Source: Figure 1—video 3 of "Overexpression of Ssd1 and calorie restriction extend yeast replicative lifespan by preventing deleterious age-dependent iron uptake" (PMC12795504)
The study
The authors hold single budding yeast cells (Saccharomyces cerevisiae, BY4741 background) in microfluidic traps and image them through their lives. They count how often each mother cell divides before death (replicative lifespan) and study the mRNA-binding protein Ssd1, calorie restriction and iron.

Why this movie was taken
It is one of four movies following Ssd1-GFP strains during ageing. The captions seem to pair a bright-field movie with a fluorescence movie for each strain. By file order this one should be the strain overexpressing Ssd1-eGFP from the strong GPD1 promoter; videos 1 and 2 should be the control with the native promoter. The caption of this file does not name the strain, so this is inferred. The frames supplied are greyscale and look like bright field, with no visible GFP signal, clock or scale bar. Methods: 60x oil, Y-shaped traps, one image every 20 min for up to 96 h; z-stacks of 5 steps of 1.7 µm. Many frames in the file are repeats.

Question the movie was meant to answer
How does a trapped mother cell bud, divide and change in appearance over its life, as a reference for where Ssd1-GFP is in the matching fluorescence movie?

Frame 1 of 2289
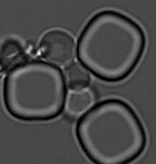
Budding yeast age by dividing asymmetrically: the mother builds each daughter as a bud, sends it a nucleus and a share of organelles, then seals it off at the neck while keeping much of the aged material herself. In other work, mothers manage roughly 20 to 30 divisions, enlarging as they go, with vacuolar acidity, mitochondria and iron balance failing along the way. Ssd1 binds mRNAs, many encoding cell-wall proteins, and restrains their translation. The experiment asks how its level affects lifespan; this strain probably overexpresses it, but bright field shows only cell form, not Ssd1.

Here three cells line up through the gap between three trap pillars, which hold cells while medium flow can carry daughters off. The large, round cell at the mouth has a smooth outline and a faint round interior zone, probably its vacuole. The cell in the throat is moulded by the pillars, and the smaller one beyond abuts it across a clear boundary. That pair could be mother and bud or just separate neighbours; one frame cannot show whether a neck joins them, nor which cell is the tracked mother. Intact outlines suggest living cells, of unknown age. Refractile granules beside the large cell, near another cell on the pillar's flank, could be lipid-rich bodies or remnants of a dead cell.

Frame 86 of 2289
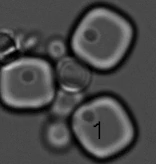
At least two trapped cells are going through budding cycles, and the flow is removing unanchored cells. The innermost cell pushes a small bud out of the far side of the trap; it swells, comes free and drifts off, and a second bud then emerges at the same exit and enlarges. In budding yeast, Cdc42-directed secretion concentrates growth in the bud, and renewed budding from the same side is usual for haploids.

The throat cell first grows rounder and broader, as a young cell does before it commits to a cycle. A tiny round body then appears at its mouth-facing surface and enlarges, most likely its own bud, although no neck is resolved. Growth on opposite sides suggests that the throat and inner cells are now separate rather than mother and bud.

The large cell once at the mouth has gone, so it was not the retained mother. The "1" comes on only about one image after this bud appears, so it probably scores a bud that is still growing, not a completed separation. Each image is held for about ten frames, so at one image per 20 min cycle times can be estimated.

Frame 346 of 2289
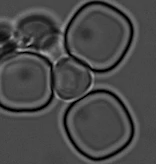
The throat cell is now clearly the tracked mother, and it is in repeated, productive division. The bud on its mouth-facing side swells to daughter size, and different bodies later occupy the same place, as the apparent division count rises from 1 to 6. The inner cell and its bud have washed away while the mother stayed, which supports their having been separate from her.

Daughters keep emerging toward the mouth. BY4741 is haploid, and haploids usually bud axially: landmark proteins such as Axl2 and Bud3 at the last division site recruit the Cdc42 machinery next to it. The trap probably also favours this exit. One daughter abuts her across a sharp boundary, consistent with septation, before the flow clears it.

The mother now fills the gap and moulds to all three pillars, suggesting gradual enlargement, though a focus shift sharpens her outline. The rounded zone inside her is probably the vacuole. Steady budding shows no sign of senescence yet.

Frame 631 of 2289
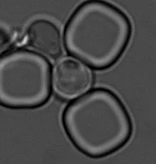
The mother is still dividing productively, with the apparent count rising from 6 to 14, a new score about every 80 min at one image per 20 min. Daughter-sized bodies keep appearing against her mouth-facing side, so polarity is repeatedly re-established on the same flank, consistent with axial budding, although the pillars also leave growth little other room. Several cells crowd the mouth at times, probably recent daughters plus neighbours, and most have now been cleared.

A large, smooth body tapers toward the mother. It may be her latest daughter, but no neck is resolved, so they may already be separate. In other work, old mothers often make larger daughters; one large body does not show that here.

Her outline changes from angular to rounded and back as focus shifts, so the gradual enlargement I suggested earlier is not supported over this interval. She now shows coarser internal structure, with a distinct zone near the mouth-facing edge, perhaps vacuole. Focus could explain this too, so I would not call it senescence.

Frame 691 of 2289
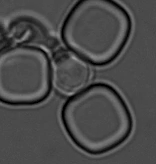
The mother is still completing cell cycles, with the apparent count rising from 14 to 15. No full bud-to-separation sequence is resolved, so the count is the main evidence. The large smooth body beside her gives way to two rounded cells with strong internal structure, and these are later gone, leaving a broad, curved body. The flow is probably still clearing daughters and neighbours, though their parentage is unclear. The refractile granules outlast this turnover, so they are more likely stuck remnants than part of a passing daughter.

Her mouth-facing edge now shows a small, uneven dark zone with a little rounded body just beyond it. This could be a new bud, consistent with continued polarity on that flank, but vacuole or an overlapping cell fits as well, since no neck is visible.

A dark centre appears inside her briefly, then vanishes. Focus through the vacuole or curved cell body could produce this, so it is not evidence of ageing. Her size is not clearly changed, and her outline stays intact.

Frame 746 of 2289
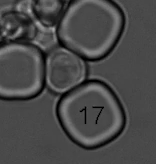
The mother completes about two more cycles, with the apparent count rising from 15 to 17, and bud growth is now easier to follow. The small body at her mouth-facing edge enlarges into a pale, rounded cell filling the exit. A small body then sits there again and swells to a similar size before 17 appears. This strengthens the earlier reading of a new bud and fits renewed polarised secretion on the same flank, although the necks remain hidden.

The latest body is angular, probably squeezed between mother, pillar and neighbouring cells. A dark boundary now lies between it and the mother, consistent with septation and separation, but contact between two curved cells could look similar. The rounded cells farther out may be earlier daughters.

The uneven dark zone at her edge has gone, so it was not a lasting ageing change. Her outline remains smooth, and the large rounded zone inside is probably vacuole, though focus affects its visibility. At 17 apparent divisions, she is still fertile, with no clear sign of senescence.

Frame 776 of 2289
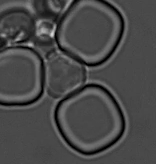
The mother has probably released the daughter counted as 17 and started the next cycle. The body at her mouth-facing side first appears as a large, rounded cell, separated from her by a sharp boundary, and then disappears, consistent with a finished septum and removal by the flow. A much smaller, angular body then occupies the same place, probably a new bud squeezed between the pillars. By the end, only a small lobe hugs her edge. Because a bud does not normally shrink, this is either the same bud in another focal plane or a different body, and the next division cannot yet be called.

If it is a bud, she has again directed secretion to the same flank, as axial budding predicts. She looks more angular, filling the corners between pillars, and her rounded internal zone is fainter. Focus has shifted, so neither growth nor vacuole loss is established. Her outline remains intact, with no clear sign of senescence.

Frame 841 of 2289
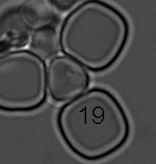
The mother probably completes one bud cycle and starts another, as the apparent count goes from 17 to 19. A pale body fills the exit and tapers into the throat against her, as expected of a bud growing out between the pillars. It then gives way to a rounder body set back from her, consistent with septum digestion and release, and a new tapering body reaches her edge as 19 appears. Each rise in the count coincides with a body in contact with her, so it may score buds rather than completed separations.

Between the two bodies, her mouth-facing margin darkens into a crescent and then a patch, which vanishes once the new body is present. A similar dark zone preceded a bud earlier, so it may be an emerging bud overlapping her edge; vacuole or focus could also explain it.

Her rounder outline comes with sharper focus, so neither growth nor shrinkage is established. Budding from the same flank continues, with no clear sign of senescence.

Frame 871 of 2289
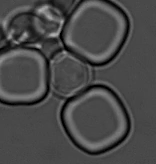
The daughter scored as 19 probably separates from the mother here. It first tapers into the throat and touches her at a narrow point, with a sharper outline than before. It then rounds up and sits back from her, with a clear gap between them. Release from a confining contact would let turgor round the cell. In other work, daughter-specific Ace2 switches on the chitinase and glucanases that dissolve the septum from the daughter's side, so such a clean gap is expected once the septum is cut.

By the end, a smaller, wedge-shaped body fills the exit behind a dark crescent at the mother's edge. It could be her next bud, but the daughter seen at another depth or a displaced neighbour fits as well, because the pillar rims show a strong focus shift. That shift also explains her thin, doubled, polygonal outline, so I would not read wall damage or enlargement into it. No further division is established, and she shows no clear sign of senescence.

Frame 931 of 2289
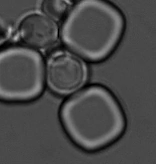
The mother completes another cycle, and the wedge-shaped body I left open is now best read as her bud. It widens, lengthens and fills the exit while still tapering to her edge, and the apparent count reaches 20 while they are in contact. It then rounds up and sits back with a gap between them, as the previous daughter did, so the septum has probably been cut. Crowding by other cells at the mouth means I cannot exclude a swapped neighbour.

As the daughter enlarges, a small notch appears at the mother's mouth-facing margin; once the daughter has moved back, this is a clear cap with a dark slit beneath it. It persists across distinct images with a similar focus, so it is probably a real structure. An emerging bud fits best, since Cdc42 polarity should restart near the last division site, but a raised scar or part of the vacuole is possible. She shows no clear sign of senescence.

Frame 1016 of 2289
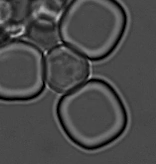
The mother goes through two more scores, with the apparent count passing 21 and reaching 22, roughly 1.5 and 2 h apart at one image per 20 min. The large daughter at her exit is replaced by a smaller, rounded cell as 21 appears. A dark gap separates that cell from her in this focal plane, so a neck hidden at another depth or a neighbour is possible. The cap at her margin is still there beside it, and I never see it grow out. A scar or an overlapping bud base is therefore as likely as the emerging bud I favoured.

Her mouth-facing margin later darkens into a patch, then shrinks to a thin band as an angular cell sits beyond it. A pale body then tapers down to meet her as 22 appears. This repeats the sequence before 19 and fits renewed secretion on the same flank, with the count again scoring a body in contact with her, but no neck is visible and crowding neighbours could substitute.

She now fills the corners between the pillars, but a focus shift prevents reading growth. Her granular interior and central dark spot are equally uncertain signs of ageing.

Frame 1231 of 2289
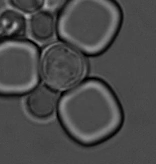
The mother remains fertile but is slowing, and she now probably buds from a new place. Her apparent count passes 23 and reaches 24 as pale bodies grow at her mouth-facing edge, each score about 2.3 h after the one before at one image per 20 min, against about 80 min earlier. Then a small knob appears in the exit opposite the mouth, where nothing sat before, tucked against her edge, and over the next images it swells into a smooth, rounded body.

Growth in place fits a bud, so she has probably aimed Cdc42-directed secretion at another flank. In other work, haploid mothers bud at random sites more often as they age (PMC5697893), but rotation in the trap would also move the bud site. No neck is visible, and a second small body enlarges at the mouth over the same images. A mother normally builds one bud at a time, so one of the two should belong to another cell, most likely the mouth one, where neighbours crowd.

Her interior becomes more mottled, with dark specks recurring across several focal appearances. They may be lipid droplets or vacuolar inclusions, possibly age-related. Her outline rounds, but focus shifts prevent confident reading of enlargement or turgor change.

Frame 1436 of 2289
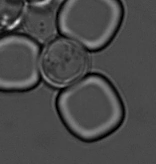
The mother has very probably raised a daughter on the flank opposite the mouth and lost it to the flow, so my alternative of a lodged neighbour is now weaker. The body in that exit keeps enlarging, is scored as 25, and becomes pear-shaped with its narrow end toward her about 3 h after it first showed. It then vanishes in one step together with the cell at the mouth, so a surge of flow probably took both, although no neck or septum is resolved.

In the next image a small body already hugs her mouth-facing edge. It grows over the following images, so she has gone back to budding there, and the apparent count reaches 26 and then 27. Those scores come about 3.5, 4 and 2 h apart at one image per 20 min, against about 80 min early in life. Such lengthening marks the last five or six buds in other work (PMC3493551), so she is probably in late life.

At matched focus she is about 15% wider than around her 21st score, so growth with age is now established. Dark specks keep recurring inside her and are numerous. They are probably lipid droplets or vacuolar inclusions, but focus alters their visibility. Her intact outline gives no sign of death.

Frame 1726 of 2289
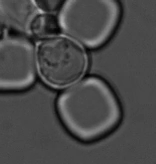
The mother raises another daughter, scored as 28 about 5 h after the 27th at one image per 20 min, and its growth can be followed. Once the large neighbour moves back, a small knob appears at her mouth-facing edge and swells over the next images, as Cdc42-directed secretion into a bud would make it. The score comes about 80 min after the knob. The body goes on to become a large round cell that abuts her for several more hours before it shifts away. No neck is resolved, but steady growth in one place favours a daughter over a neighbour. A second small body then enlarges beyond her flattened edge and could be a bud or a neighbour.

She is also genuinely larger. At matched focus her diameter is about a tenth greater than at 26, and the pillars stand slightly further apart, so turgor-driven growth is probably pushing the soft pillars outward.

Her interior reorganises. The scattered specks gather in the mouth-facing half, while a broad, smooth zone occupies the other. The split recurs in many distinct views, so an enlarged vacuole crowding granular cytoplasm aside is likely, as is common in old mothers in other work. The far exit stays empty, consistent with budding toward the mouth. Her intact outline shows no sign of death.

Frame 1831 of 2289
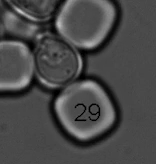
The mother reaches an apparent 29th score, but only about 260 frames after the 28th, close to 9 h at one image per 20 min, so her cycle has slowed severely. Such late lengthening is typical of old mothers in other work and is often called senescence entry (PMC9444243). The bud behind this score is not resolved. A round body swells against her mouth-facing edge early on and is gone one image later, and the large round cell that then touches her dome sits farther away as 29 appears. Either could be a daughter or a neighbour.

She bulges gradually into the throat, ending as a blunt dome toward the mouth, then appears abruptly smaller and more oval as the focus shifts strongly. The pillars have not closed in on her; if anything they stand slightly further apart, so she is still pressing outward. The apparent shrinkage is therefore probably focus, not water loss or falling turgor.

Inside, a ring-shaped inclusion appears near the mouth-facing edge and disperses, and specks move to the opposite side before a curved boundary again separates granular cytoplasm from a smooth zone. This still fits a large vacuole, though the arrangement is less fixed than I implied. Her outline remains continuous, so death cannot be called.

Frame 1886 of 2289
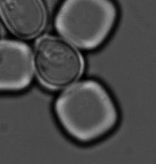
The mother is alive but raises no clear new bud here. A small, pointed lip on her mouth-facing margin persists without enlarging. It could be a stalled or very young bud, or a scar from earlier divisions. At one image per 20 min these views span less than two hours, far shorter than her last interval, so the missing bud does not by itself show that she has stopped.

Her outline stays continuous and, if anything, slightly broader, consistent with maintained turgor.

Her granular cytoplasm stays in the mouth-facing half while the opposite half remains smooth, which supports a large vacuole. Specks and a small ringed inclusion keep changing place and form within the granular half, probably as lipid droplets or vacuolar inclusions move through focus.

Outside her, the pale angular body at the mouth disappears as the large oval cell moves in against her. This is probably displacement by flow or crowding, not budding.

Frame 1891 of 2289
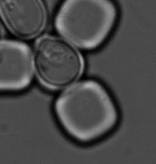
The mother does not visibly change over this interval: her outline, the small pointed lip at her mouth-facing margin, the granular half of her cytoplasm and the smooth zone that is probably vacuole all match the previous view, as does the large oval cell against her. In a living yeast, lipid droplets and vacuolar inclusions would normally shift between exposures 20 minutes apart, so this exact match, down to the individual specks, most likely means the same exposure is repeated, not that her cytoplasm has stopped moving.

This therefore adds nothing to the case for a slowing cycle, and it cannot separate a stalled bud from a scar at the lip. Her intact outline still gives no sign of death.

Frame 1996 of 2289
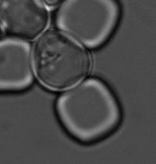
The mother is alive and swollen, but she makes no recognisable bud. About 5.5 h have now passed since the 29th score at one image per 20 min, still less than the nearly 9 h before it, so a slow cycle and an arrest remain equally possible. The pointed lip at her mouth-facing margin gives way to a broad, flat contact with the large neighbouring cell, as expected when two turgid walls press together. The lip has not grown into a bud, so a scar or a margin seen at another depth now seems likelier.

Her outline broadens abruptly along with a focus shift, then stays nearly constant while filling the gap between the pillars. The abrupt step is therefore not growth, but the sustained fullness argues further against lost turgor.

Her specks gather near the mouth, disperse with a dark spot into the smooth half, regroup and finally cluster beside a pillar. Droplets or vacuolar inclusions are probably moving around a large, changeable vacuole, though some shifts may be focal. This mobility, with an intact outline, argues against death. No new division is established.

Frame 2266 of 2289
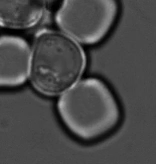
The mother remains alive without producing a clear bud for about 14.5 h since the 29th score at one image per 20 min, well beyond her longest earlier interval, so terminal arrest is now likely. She bulges broadly through a gap between pillars away from the mouth, with no constriction, which fits continued turgor and wall expansion better than polarised budding. She then looks narrower and more oval as focus shifts, but she has not lost water. At matched focus she is about 15% wider than shortly after the 29th score, and the pillars have moved further apart around her. Growth without division is therefore going on, as arrested yeast do when biosynthesis outlasts the cell cycle.

Her specks move toward the bulge and then line up as a band across her middle, between two smooth zones. They are probably in cytoplasm squeezed between large vacuole lobes, so the single smooth zone I described earlier was too simple. The band later gives way to a cluster near the bulge, though focus contributes.

The large neighbour draws away and her flattened margin rounds, as expected when contact is relieved. A raised cap exposed there could be a scar, stalled bud or stuck material. Her continuous outline argues against lysis.

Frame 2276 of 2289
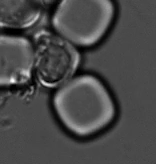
The mother has almost certainly died, probably by lysis. Within one 20-min step between distinct images, her broad, smooth body collapses into a small, dark, coarsely granular mass, and the vacuole-like smooth zones are gone. A pale margin now separates this mass from her outer edge, widest toward the third gap, where she never budded, as expected if the protoplast shrinks inside its wall. Focus alone is unlikely, because the neighbour beyond the mouth keeps its rounded outline.

The pillars spring back toward her and regain most of the spacing they had before she swelled, strong support for the idea that her turgor was pushing them apart. Fresh ragged material clings to the pillar beside her former bulge. It is probably leaked contents, placing the failure of wall and membrane there, though debris from the flow is possible.

The last view repeats the collapsed state exactly, so probably the same exposure. The budless phase, nearly 15 h after the 29th score, thus looks like terminal arrest. Ssd1 supports wall integrity in other work, but this one death cannot be attributed to its level: a mother in the native-promoter control movie also ends in a sudden collapse with material beside it.

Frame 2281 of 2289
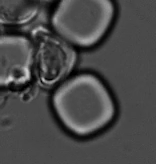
The mother's remains keep shrinking, which supports death rather than a brief osmotic shock from which she might re-swell. Her dark, granular protoplast narrows from a rounded mass to a slim oval, and pale margins now separate it from her outer edge both beside the pillar and, more widely, toward the third gap. That outer layer is probably the empty wall: crosslinked glucan and chitin can outlast the membrane, although without turgor it relaxes, and its edge in the third gap has drawn inward. The pillars close in a little further, as expected once nothing holds them apart. Continued leakage, perhaps with digestion by released vacuolar proteases, could shrink the contents. The neighbour keeps its rounded outline, so a general change in the medium is unlikely.

The cap at her mouth-facing end survives the collapse and now stands out as a rigid arch. That fits scar or aborted-bud wall better than a living bud, though stuck debris remains possible. The ragged material on the pillar now looks like small ringed bodies, perhaps leaked contents rounding into droplets or vesicles, though a slight focus shift could contribute.

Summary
A budding yeast mother directs secretion into a bud, seals it off, releases it and begins again, while keeping much of the ageing material. Each image is held for about ten frames, so if one image means 20 min the movie spans about 76 h. The throat cell shows its first bud by frame 86 and is clearly the tracked mother by 346. Her apparent count, which scores buds still beside her, reaches 6 at 301, 14 at 625, 17 at 746, 22 at 1005, 27 at 1425, 28 at 1573 and 29 at 1831. Scores come about every 80 min up to 17, about 2.3 h apart by 23–24, then mostly 3.5–5 h and finally nearly 9 h. Most daughters emerge toward the mouth, and flow removes them; from about frame 1213 she very probably makes one on the opposite flank. She enlarges from about the 21st score on: at matched focus her diameter grows by roughly 60% between frames 945 and 2265, and she pushes the pillars apart. Her granular cytoplasm becomes set apart from smooth zones, probably enlarged vacuole. From 1831 she shows no clear new bud, yet she keeps swelling and her specks keep moving, so she is alive but probably arrested. Between 2266 and 2276 she collapses, probably by lysis, the pillars spring back, and by 2281 her shrunken protoplast lies inside what is probably the empty wall.

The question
The movie answers partly. It follows one mother from productive budding to death, with an apparent lifespan of 29, and it gives a usable reference for her outline and stage: fast cycles (up to about 746), lengthening cycles (from about 1016), swelling and internal change (1436–1886), budless survival (1831–2266) and collapse (2276–2281). The growth of two late daughters can be followed directly (frames 1213–1305 and 1533–1705), but other divisions rest mainly on the drawn count, because necks are hidden and neighbours crowd the mouth. Bright field does not show Ssd1. The fluorescence file captioned as a PGPD1-SSD1-GFP cell does not appear to follow this mother: it is shorter, and its mother repeatedly buds through a gap this one never used. The strain is therefore still inferred, and Ssd1 cannot be placed in this cell from that file. The native-promoter control cell reaches an apparent 22 and collapses soon after, but one cell of each cannot show what overexpression does. In other work, moderate Ssd1 overexpression extends lifespan (PMC6097839).

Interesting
1. Long budless survival with growth. The count slows from about 22 and stops at 29, and the mother then lives nearly 15 h while widening by about 15%; the control cell dies within about two hours of its last score. Growth without division suggests terminal cell-cycle arrest. I am fairly sure of the pause, less of its being arrest. Whi5 and histone reporters would identify the stage, and many cells per strain would show whether Ssd1 level matters.

2. Lysis near a bulge. She bulges between the pillars, and at collapse material appears on the pillar beside that bulge. Her wall may have failed there under sustained turgor, perhaps weakened by altered Ssd1-dependent translation. Collapse is near certain, but its site and cause are speculative, and the control cell also ends in sudden collapse. Propidium iodide, wall stains and sorbitol support would test this.

3. Late bud-site change. A knob appears on the flank opposite the mouth, grows and disappears (frames 1213–1305), and the next bud is back at the mouth. Axial landmarks may fail with age, or she may have rotated. The control cell also changes exit during life, so this need not involve Ssd1. Budding there is very probable, but its cause is open. Calcofluor-stained scars with a septin reporter would distinguish these.

